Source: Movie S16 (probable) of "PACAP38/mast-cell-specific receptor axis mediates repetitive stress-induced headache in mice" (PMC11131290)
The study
The authors use repeated restraint stress or injection of the neuropeptide PACAP38 into the dura of male mice, wild-type or lacking the mast cell receptor MrgprB2, and test headache-like behaviour and trigeminal ganglion (TG) neuron activity.

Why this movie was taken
It shows the exposed, intact TG of a living, anaesthetised Pirt-GCaMP3 mouse. Almost all primary sensory neurons express GCaMP3 (green, brighter when calcium rises). If it is S16, the mouse is wild-type, had vehicle injected into the dura (imaging 3 h later in the PACAP38 series), and receives capsaicin in the facial skin after four baseline cycles. Other listed movies show spontaneous activity or a 0.4 g von Frey filament. Single panel, 5× objective, 200 frames; no clock or scale bar. The methods give ten frames per cycle over a 0 to 100 µm range, so neighbouring frames may differ in depth; this file's timing is unknown.

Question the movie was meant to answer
Which TG neurons, if any, change in calcium signal during the recording, when, and where?

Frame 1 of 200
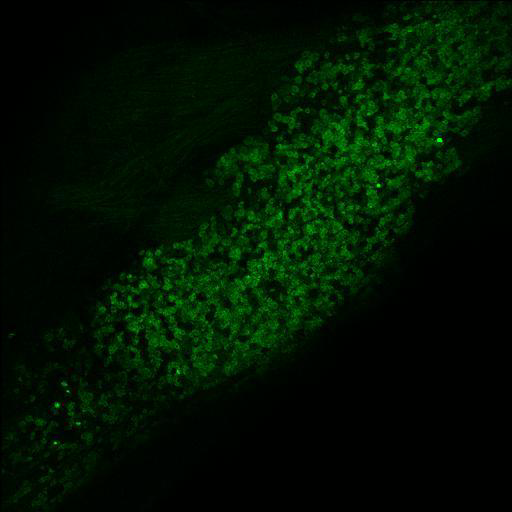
The exposed trigeminal ganglion holds the cell bodies of sensory neurons serving the face, mouth and dura, here packed into a broad band beside a faint, striated sheet of what are probably their axon bundles. Each neuron is pseudounipolar: one branch reaches the periphery, the other the brainstem. Spikes arriving from the periphery can invade the soma and open voltage-gated calcium channels, so GCaMP3 brightening reports firing indirectly. Many somata appear as rings, as expected if GCaMP3 is largely kept out of the nucleus. The dark gaps probably contain unlabelled satellite glia, vessels, fibres or out-of-focus neurons.

If this is Movie S16, capsaicin in the facial skin will open TRPV1 on nociceptor endings, testing how many neurons respond after dural vehicle, without PACAP38 sensitisation.

For now most neurons share a low, fairly even signal, consistent with resting calcium. A few small, bright profiles stand out: two isolated ones toward the margin away from the fibres, and a loose group at the ganglion's sparse, dim end. They could be spontaneously active neurons, injured cells with persistently high calcium, or autofluorescent material; one frame cannot separate these. Later changes must also recur at matching depth, because focus may step between frames.

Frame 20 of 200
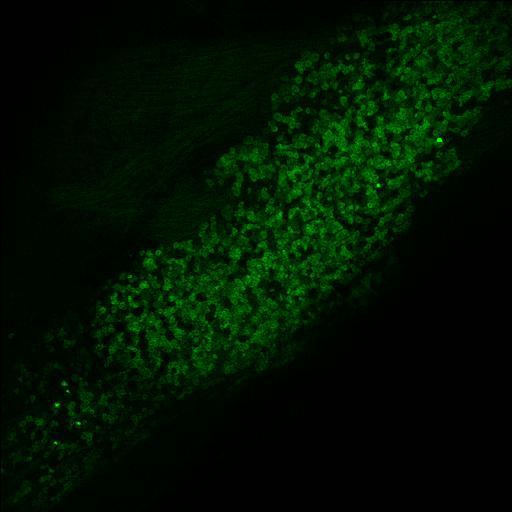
Most trigeminal neurons stay at resting calcium, but a few scattered ones are already firing in brief, probably spontaneous bursts. One soma on the margin away from the fibres, near the sparse end, is bright at frame 1 and largely dim by the next. A second, close by on that margin, flashes at frames 4 and 6. A third, within the band near the sparse end, flashes at 8 and again at 14, when it reaches about 2.5 times its resting signal. Each is back near rest within a frame or so while its neighbours keep their places, which fits spikes loading a soma with calcium that pumps and mitochondria then remove. Return at the same spot argues against noise.

If ten frames make one cycle, these are the first two of four baseline cycles, before any capsaicin, so this sparse firing would be the resting level of activity.

The two isolated bright profiles and most of the loose group at the sparse end persist throughout, which favours sustained high calcium, as in damaged cells, or autofluorescent material. Along the margin away from the fibres, faint somata fade slowly as a strip, so a slow change of depth probably runs alongside the firing.

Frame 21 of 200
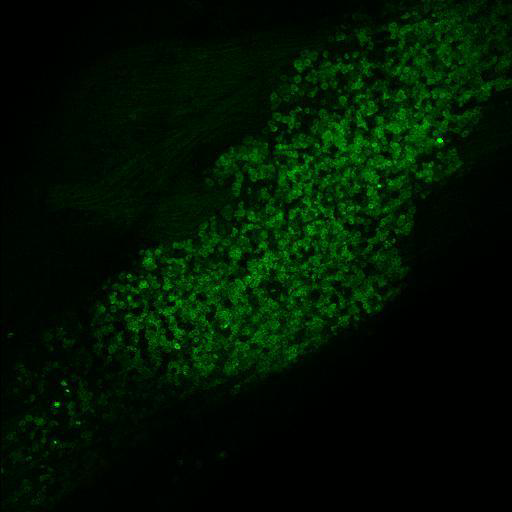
The trigeminal neurons along the margin away from the axon bundles have most likely come into the imaged plane rather than fired together. Over a single frame a whole strip of ring-like somata appears where the tissue was nearly dark, its signal rising more than fourfold, while neurons in the middle of the band keep their positions and change by only a few per cent. The sparse end dims in the same frame, as if the ganglion had tilted. Evoked calcium entry would instead brighten cells already visible, scattered by receptive field and nociceptor type. No such jump occurred at frame 11, so a depth scan repeating every ten frames is an unlikely cause; a movement of the animal or a refocus fits better.

Two somata within the band, toward its sparse end, now stand out above their neighbours, and one has doubled since the previous frame. They might be firing spontaneously, but could equally be newly in focus. Most other neurons remain near resting signal, so there is still no evidence of a population response.

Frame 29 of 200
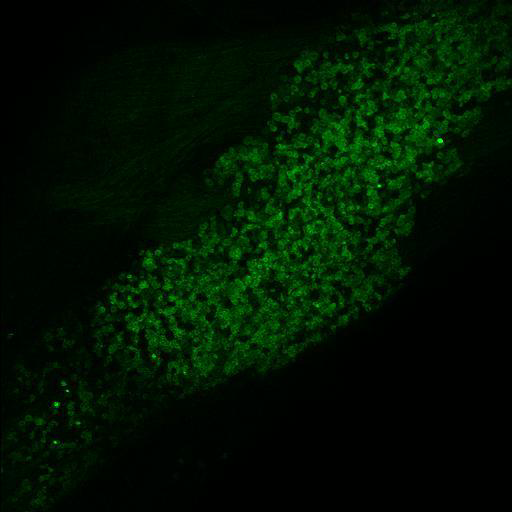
A few individual trigeminal neurons are probably firing in brief, unsynchronised bursts while the rest stay at resting calcium. Of the two somata that stood out within the band, one dims by the next frame and brightens again at frame 28; the other stays bright for two frames and is nearly back to rest by the third. On the margin away from the fibres, two adjacent somata brighten together at frame 22, and the outer one flashes again alone at 27. The soma that stands out now, closer to the sparse end, is the one that flashed at frames 8 and 14. The margin has kept nearly the same depth between neighbouring frames, and surrounding cells change far less, so calcium entry during spontaneous spiking followed by clearance fits these cells better than refocusing. A small set of the same neurons appears to fire repeatedly.

The neurons along the margin away from the fibres fade together as ring outlines soften, as expected if the tissue settles slowly out of focus after its sudden shift. The persistent bright profiles remain, unlike these transient cells. If this is still baseline, these bursts represent the background activity against which any capsaicin response must be judged.

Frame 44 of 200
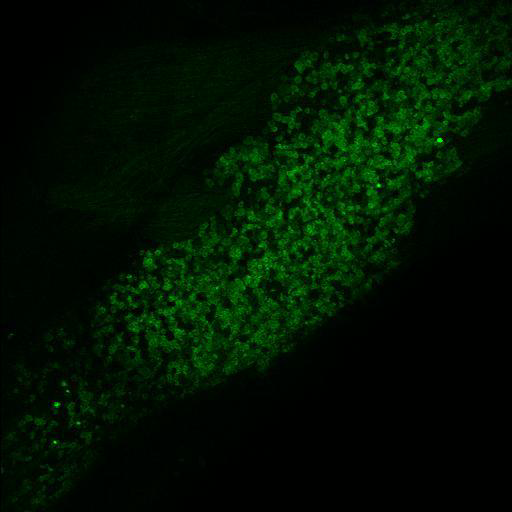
The trigeminal neurons remain near resting calcium, with the same sparse bursting of individual cells, now mostly weaker. The soma that stood out toward the sparse end is dim at the next frame but flashes again, less strongly, at frame 32, so its activity recurs rather than ending. The inner of the two adjacent margin neurons brightens at 34 and again at 38, and a spot among the axon bundles appears at 37 for a single frame. No two of these join in a group, which fits independent spike bursts, each followed by calcium clearance, although one-frame flicker cannot be excluded for the faintest. The steady bright profiles persist, so they still look like damaged cells or autofluorescent material.

The margin away from the fibres keeps fading as a continuous strip, probably from slow tissue settling or focus drift rather than many neurons losing calcium together. No abrupt return like that at frame 21 occurs at frames 31 or 41, so a regular ten-frame depth cycle looks still less likely, and the timing of capsaicin is doubtful with it. If capsaicin did arrive after frame 40, no scattered set of neurons has visibly responded by frame 44.

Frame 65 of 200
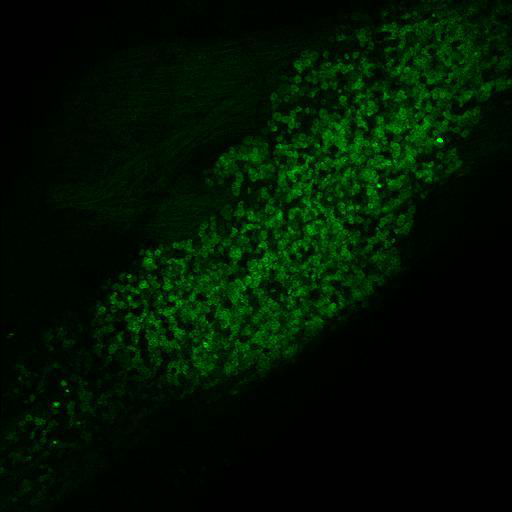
The trigeminal neurons still show no population calcium response; single cells fire briefly while a different layer of somata comes into view. The strip along the margin away from the axon bundles keeps thinning through about frame 61, then ring-like cells reappear together over frames 64 and 65, much as at frame 21. Meanwhile the sparse end loses signal, including one of its bright profiles, which had seemed steady. Opposite changes at the two edges fit the ganglion tilting or shifting through focus better than neurons gaining and losing calcium. The roughly 40-frame gap since the last return again argues against a ten-frame depth cycle. A movement of the animal or refocusing is possible, but unproven.

Against this, the outer margin neuron near the sparse end, already active at frames 22 and 27, doubles its signal at 47 and again at 59, each time for one frame, and the recurrent soma inside the band flashes at 63. The strongest event is a soma on the fibre side of the band, toward the sparse end, which reaches about 2.4 times rest at frame 64 and is quiet before and after. At frame 65 another soma inside the band near the sparse end stands out; it could be newly in focus. If capsaicin has arrived, it has not visibly recruited a scattered group of nociceptors.

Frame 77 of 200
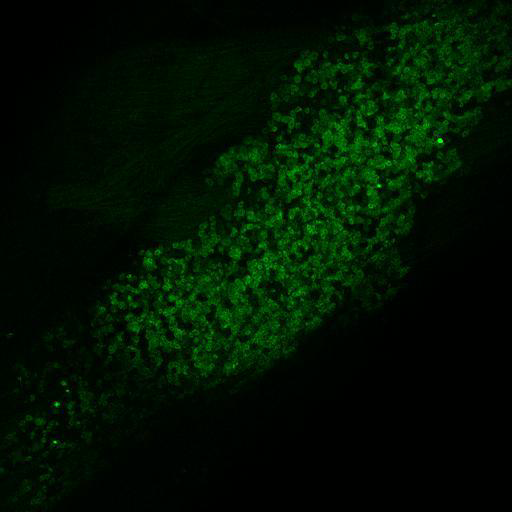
The trigeminal neurons still show no coordinated calcium rise, only what is probably sparse, brief firing in single cells. The soma that stood out near the sparse end at frame 65 is dim two frames later while its neighbours stay visible, which favours a short burst over the refocusing I had left open, although one-frame flicker remains possible. Another small soma deeper in the band stands out faintly around frames 71 to 75 and is inconspicuous by frame 77. Any such signal is too small and isolated to suggest nociceptor recruitment.

Along the margin away from the axon bundles, the strip again thins gradually, then by frame 77 a dim, gappy fringe of cells appears at its edge. A continuous strip changing together again fits a shift in depth better than firing. The persistent bright profiles at the margin and sparse end remain, consistent with damaged cells or autofluorescent material. If capsaicin is already on the skin, these neurons show no clear response.

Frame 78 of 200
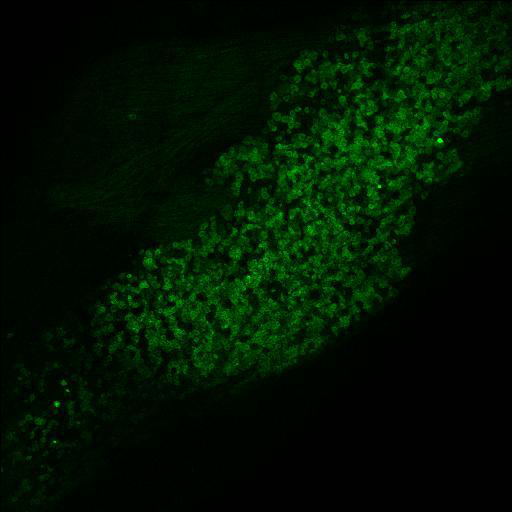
The trigeminal neurons along the margin away from the axon bundles are again most likely being carried into focus, not firing together. The dim, gappy fringe of frame 77 fills within one frame into a continuous strip of somata, many ring-like, while neurons in the middle of the band keep their positions and roughly their resting signal, and the sparse end dims slightly. Capsaicin acting through TRPV1 should instead pick out scattered nociceptors and leave their neighbours dim.

This is the third such return, after frame 21 and the one complete by frame 65. The uneven spacing argues against a fixed depth cycle and suggests irregular tissue movement or manual refocusing, so the timing of capsaicin remains unknown.

Among the axon bundles a small ring-shaped profile brightens at exactly the place where a spot flashed at frame 37. Its dark centre and return suggest an outlying neuron soma lying between the fibres and firing now and then, rather than noise. One small soma in mid-band is also slightly brighter, too weakly to establish calcium entry. The persistent bright profiles remain. I see no evoked group response.

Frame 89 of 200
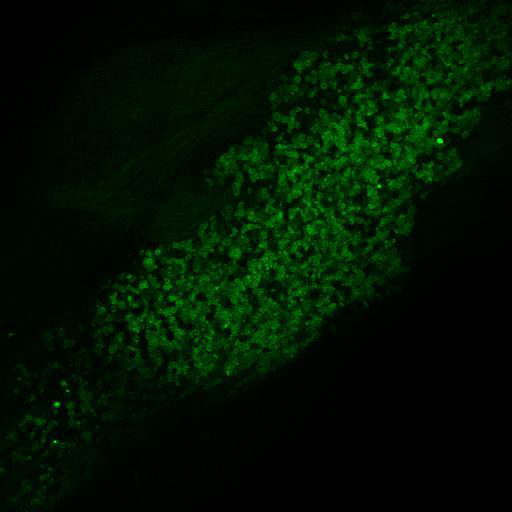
The trigeminal neurons remain near resting calcium, with no scattered group brightening as TRPV1-driven nociceptor firing should produce. The small mid-band soma and the ring-shaped cell among the axon bundles that stood out at frame 78 are inconspicuous by the next frames.

Single neurons still flash. One near the isolated bright profile on the margin doubles at frame 83 and is dim again at 84. The soma within the band near the sparse end, active at frames 8, 14, 29, 32 and 63, flashes at 85. At frame 89 the outer margin neuron toward the sparse end, seen at 22, 27, 47 and 59, is bright once more, though less strongly. Return of the same cells, each alone and for about one frame, fits sparse spontaneous firing better than noise, and no neighbours join them.

Along the margin away from the axon bundles, the neurons fade again as a continuous strip, unevenly but clearly by frame 89, while mid-band somata hold their positions and signal. This repeats the earlier pattern of a quick return and slower loss, and still favours a depth shift over calcium clearance.

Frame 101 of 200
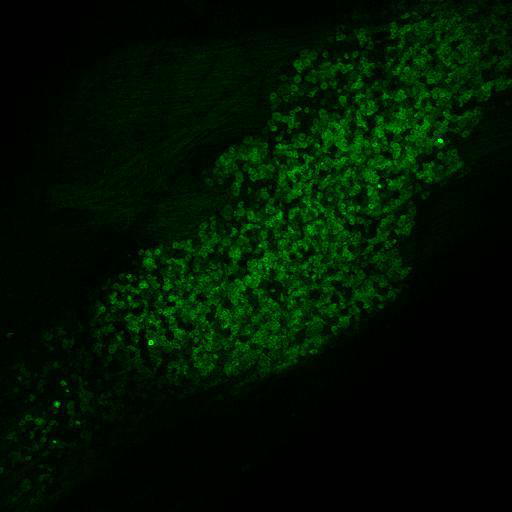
One trigeminal neuron within the band, toward the sparse end, has probably just fired strongly enough to load its soma with calcium. It was at rest in the frame before and is now about 2.5 times brighter, while its immediate neighbours keep their positions and resting signal, which makes refocusing a poor explanation. The trigger could be spontaneous spiking or the first nociceptor responding to capsaicin. One cell cannot decide, and later frames must show whether the signal lasts or others join.

The outer margin neuron seen at frame 89 is dim at 90, bright again at 91 and dim at 92, so it fired two short bursts rather than one longer one. Within the next three frames the recurrent soma in the band flashes at 92 and the inner margin neuron beside it at 94. The same few cells near the sparse end therefore account for much of the visible activity.

Along the margin away from the axon bundles, somata stay faint through frame 99, then partly reappear together over frames 100 and 101 as a gappy fringe, while the sparse end dims. This again looks like a shift in depth, probably the ganglion moving; the burst in the band comes in the same frame, so a movement that also stimulated an afferent is possible. Most neurons remain at resting calcium.

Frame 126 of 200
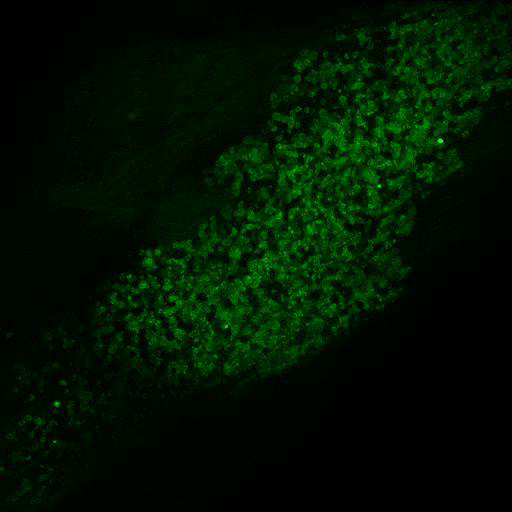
The trigeminal neurons still fire mostly one at a time, and several of them are cells already seen to fire. The soma that lit up within the band at frame 101 is dim at 102, brightens more weakly at 103 and is back among its resting neighbours by 104. That favours two brief spike bursts followed by calcium extrusion and uptake over the start of a sustained capsaicin response.

The outer neuron on the margin away from the axon bundles, active at 89 and 91, now reaches about 2.5 times rest at frame 107 and flashes again at 113 and 119, each for one frame. Another margin soma farther from the sparse end brightens at 110. The ring-shaped cell among the axon bundles, seen at 37 and 78, brightens at 112 and again at 126, when a small soma deeper in the band is also slightly brighter. Repeated, unsynchronised flashes are what spontaneously active neurons should give. If TRPV1-bearing nociceptors have been stimulated, they have not visibly responded as a group.

The margin dims slowly to frame 122, then fills in again as a strip at 123 and 124 while the sparse end loses signal. This is a smaller repeat of the earlier depth shifts. The brightest persistent profiles remain.

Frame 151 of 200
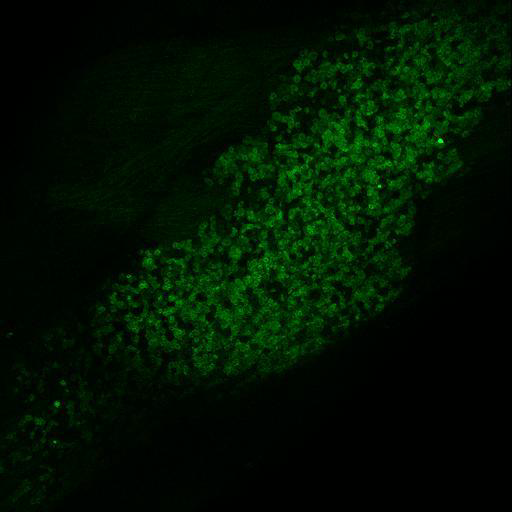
The trigeminal neurons remain near resting calcium, with sparse single-cell firing still going on. The small soma brighter at frame 126 has faded by frame 130. The small profile near the sparse end that stands out at frame 130 is the soma that has flashed since the start of the movie; it doubles for one frame here and again at 150, so it is a recurrently active neuron rather than flicker. The ring-shaped cell among the axon bundles brightens again at 136.

At frame 137 the two adjacent neurons on the margin near the sparse end roughly double together and both are dim at 138. They did the same at frame 22, but have usually flashed separately, so chance overlap is as likely as coupling. In the same frame the strip along the margin away from the axon bundles brightens slightly and the sparse end dims, another small depth shift; since the shift persists and the two flashes do not, refocusing alone cannot explain them. A movement that stimulated both is possible.

The somata otherwise hold their positions and the margin thins only slightly. This makes it less likely that focus changes are hiding a large, lasting response in the visible layer, although GCaMP3 may miss a few spikes and deeper cells are unseen. If capsaicin has been applied, it has recruited few or no visible nociceptors; a spontaneous-activity recording would look much the same.

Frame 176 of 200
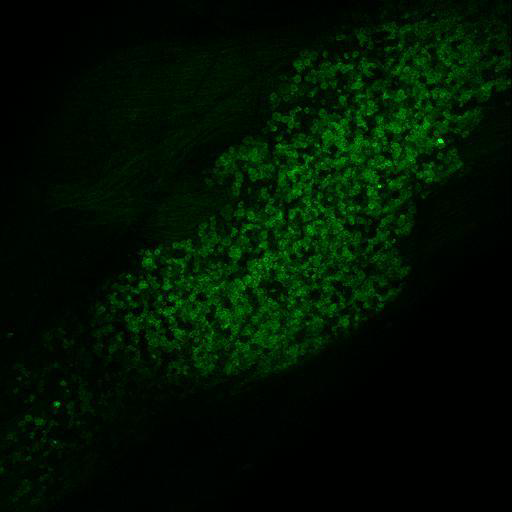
Most trigeminal neurons stay at resting calcium, but a small cluster of single-cell bursts appears around frames 158 to 166. The outer margin neuron near the sparse end brightens at 158. At 160 two somata within the band light up in the same frame: one that fired at 65, doubling again, and the one that fired at 101. The second is dim at 161 and bright again at 162 and 163, much like its double burst at 101 and 103. Single somata elsewhere flash at 159, 165 and 166. Each dims within a frame or two, and no wider group of nociceptors joins or stays bright, as a strong TRPV1 response should require.

These bursts begin just as the margin away from the axon bundles brightens as a strip at frame 158 and the sparse end dims, another shift in depth. The strip then fades slowly, but the flashing cells lie in stable tissue and return to rest far faster, so they are probably real calcium rises; a movement of the animal could have both shifted the ganglion and excited afferents.

One small profile at the sparse end halves its signal between frames 158 and 159, together with a drop in the brighter profile beside it. Loss that abrupt and shared fits leaving focus, not calcium clearance. The brightest isolated profile on the margin remains, still favouring a damaged cell or autofluorescent material.

If capsaicin has been applied, this would fit weak recruitment without PACAP38 sensitisation, though it cannot show that capsaicin was given.

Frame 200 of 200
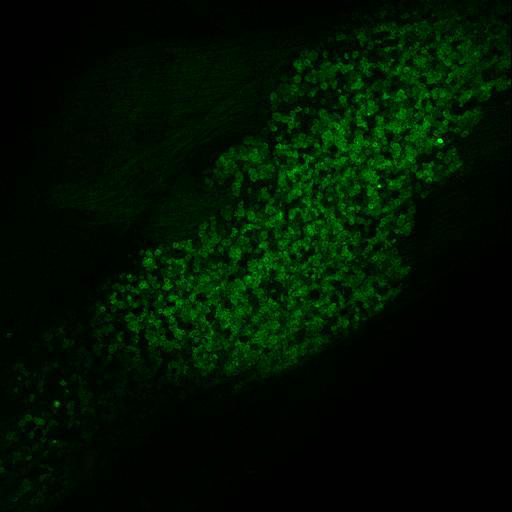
The trigeminal neurons end the recording as they began, mostly near resting calcium with a few cells firing briefly. The inner neuron of the adjacent margin pair doubles at frame 186, another margin soma farther along flashes at 187, remaining slightly bright at 188, and the recurrent soma near the sparse end doubles at 189. Each is dim again within a frame or two, and no group joins them. Mid-band somata keep their positions and nearly their signal.

The margin away from the axon bundles brightens as a strip at frame 181 and then fades slowly, a last small depth shift. The brighter profile at the sparse end drops in that same frame, recovers partly by about 192 and fluctuates to 200, so its fading is better explained by depth than by calcium clearance. The isolated bright profile on the outer margin persists, but its signal is often at the display ceiling, so calcium changes in it could go unseen.

Across the movie, the likely activity is repeated brief firing in a small set of scattered neurons, from frame 1 to the end, with the strongest bursts at frames 14, 64, 101, 107 and 160; the larger margin changes fit depth shifts. Flashes were, if anything, commoner in the first 40 frames than later, so no onset of a response can be seen. If this is the vehicle recording, capsaicin recruited few or no visible nociceptors, as weak drive without PACAP38 sensitisation might produce. Without a stimulus mark, an unstimulated ganglion would look much the same, and small responses or deeper cells could be missed.

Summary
The trigeminal ganglion's sensory neurons carry signals from the face, mouth and dura to the brainstem. Spikes that invade a soma can open calcium channels, and GCaMP3 reports the calcium rise. Most neurons stayed near resting calcium from frame 1 to 200. Against this quiet, a small set of scattered neurons fired brief, probably spontaneous bursts throughout, many of them repeatedly. A soma in the band near the sparse end flashed at least ten times (among them frames 8, 14, 29, 63, 85, 130, 150 and 189). Two adjacent neurons on the nearby margin did so too, the outer one at 22, 27, 47, 59, 107, 113, 119 and 137. Most flashes lasted one or two frames and roughly doubled the soma's signal, as expected if pumps and mitochondria clear the calcium.

Whole strips of neurons along the margin away from the axon bundles appeared together at about frames 21, 65, 78, 101, 123, 137, 158 and 181, fading slowly between, while the sparse end dimmed in the same frames. Opposite changes at the two ends fit the ganglion tilting or shifting in depth. The shifts became smaller after about frame 101 but did not stop.

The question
A few scattered neurons changed calcium signal briefly. The best evidence is the recurrent soma near the sparse end, the adjacent margin pair, the soma bright at 64, the band neuron bright at 101, 103, 160 and 162–163, and another at 65 and 160. In tissue where depth was stable, clear flashes numbered about 25 in the first 40 frames and 50 in the next 160. No rise in activity marks a capsaicin onset, and no scattered population stayed bright, as a strong TRPV1-driven response should produce.

If this is the vehicle recording, capsaicin recruited few or no visible nociceptors. However, there is no stimulus mark or clock, and the same 200 frames are also deposited as another listed movie of the paper (MOESM22), so the condition cannot be settled from the files. Sparse repeated flashes also occur in the three other recordings compared, far more of them in one (MOESM24). Weak responses or deeper neurons could be missed.

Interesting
1. The strongest bursts cluster around the depth shifts. Of the twelve largest flashes in stable tissue, six fell within one frame before to two frames after a shift, where about two would be expected, and two other recordings show a similar tendency. Two band neurons each fired near two separate shifts (65 and 158; 101 and 158). Movement of a lightly anaesthetised animal, or handling, may both shift the ganglion and excite mechanosensitive afferents. Confidence is low to moderate: events are few, and the shift itself could disturb the signal. Test by recording facial muscle activity and breathing with the imaging.

2. The two adjacent margin neurons brightened together at frames 22 and 137 but usually flashed separately, no more overlap than chance predicts. In other work, gap-junction coupling between trigeminal neurons rose from about 2% to 13% in an itch model (PMC8909456); little coupling here could mark an unsensitised ganglion. Confidence is low. Compare neighbouring pairs after PACAP38, with and without gap-junction blockers.

3. A small ring-shaped profile among the axon bundles flashed at the same place at frames 37, 78, 90, 112, 126 and 136. Its dark centre suggests an outlying neuron soma rather than an active axon. Confidence is moderate. Test with higher-magnification stacks and post-hoc staining for neuronal somata.

4. Bright profiles at the sparse end lost signal largely in steps, at the frames of the depth shifts, so leaving focus explains them better than calcium clearance. Those at the margin persisted and may be damaged neurons or autofluorescent material, but the brightest is often at the display ceiling. Test with a calcium-insensitive channel, GCaMP-negative mice, and ATF3 staining.

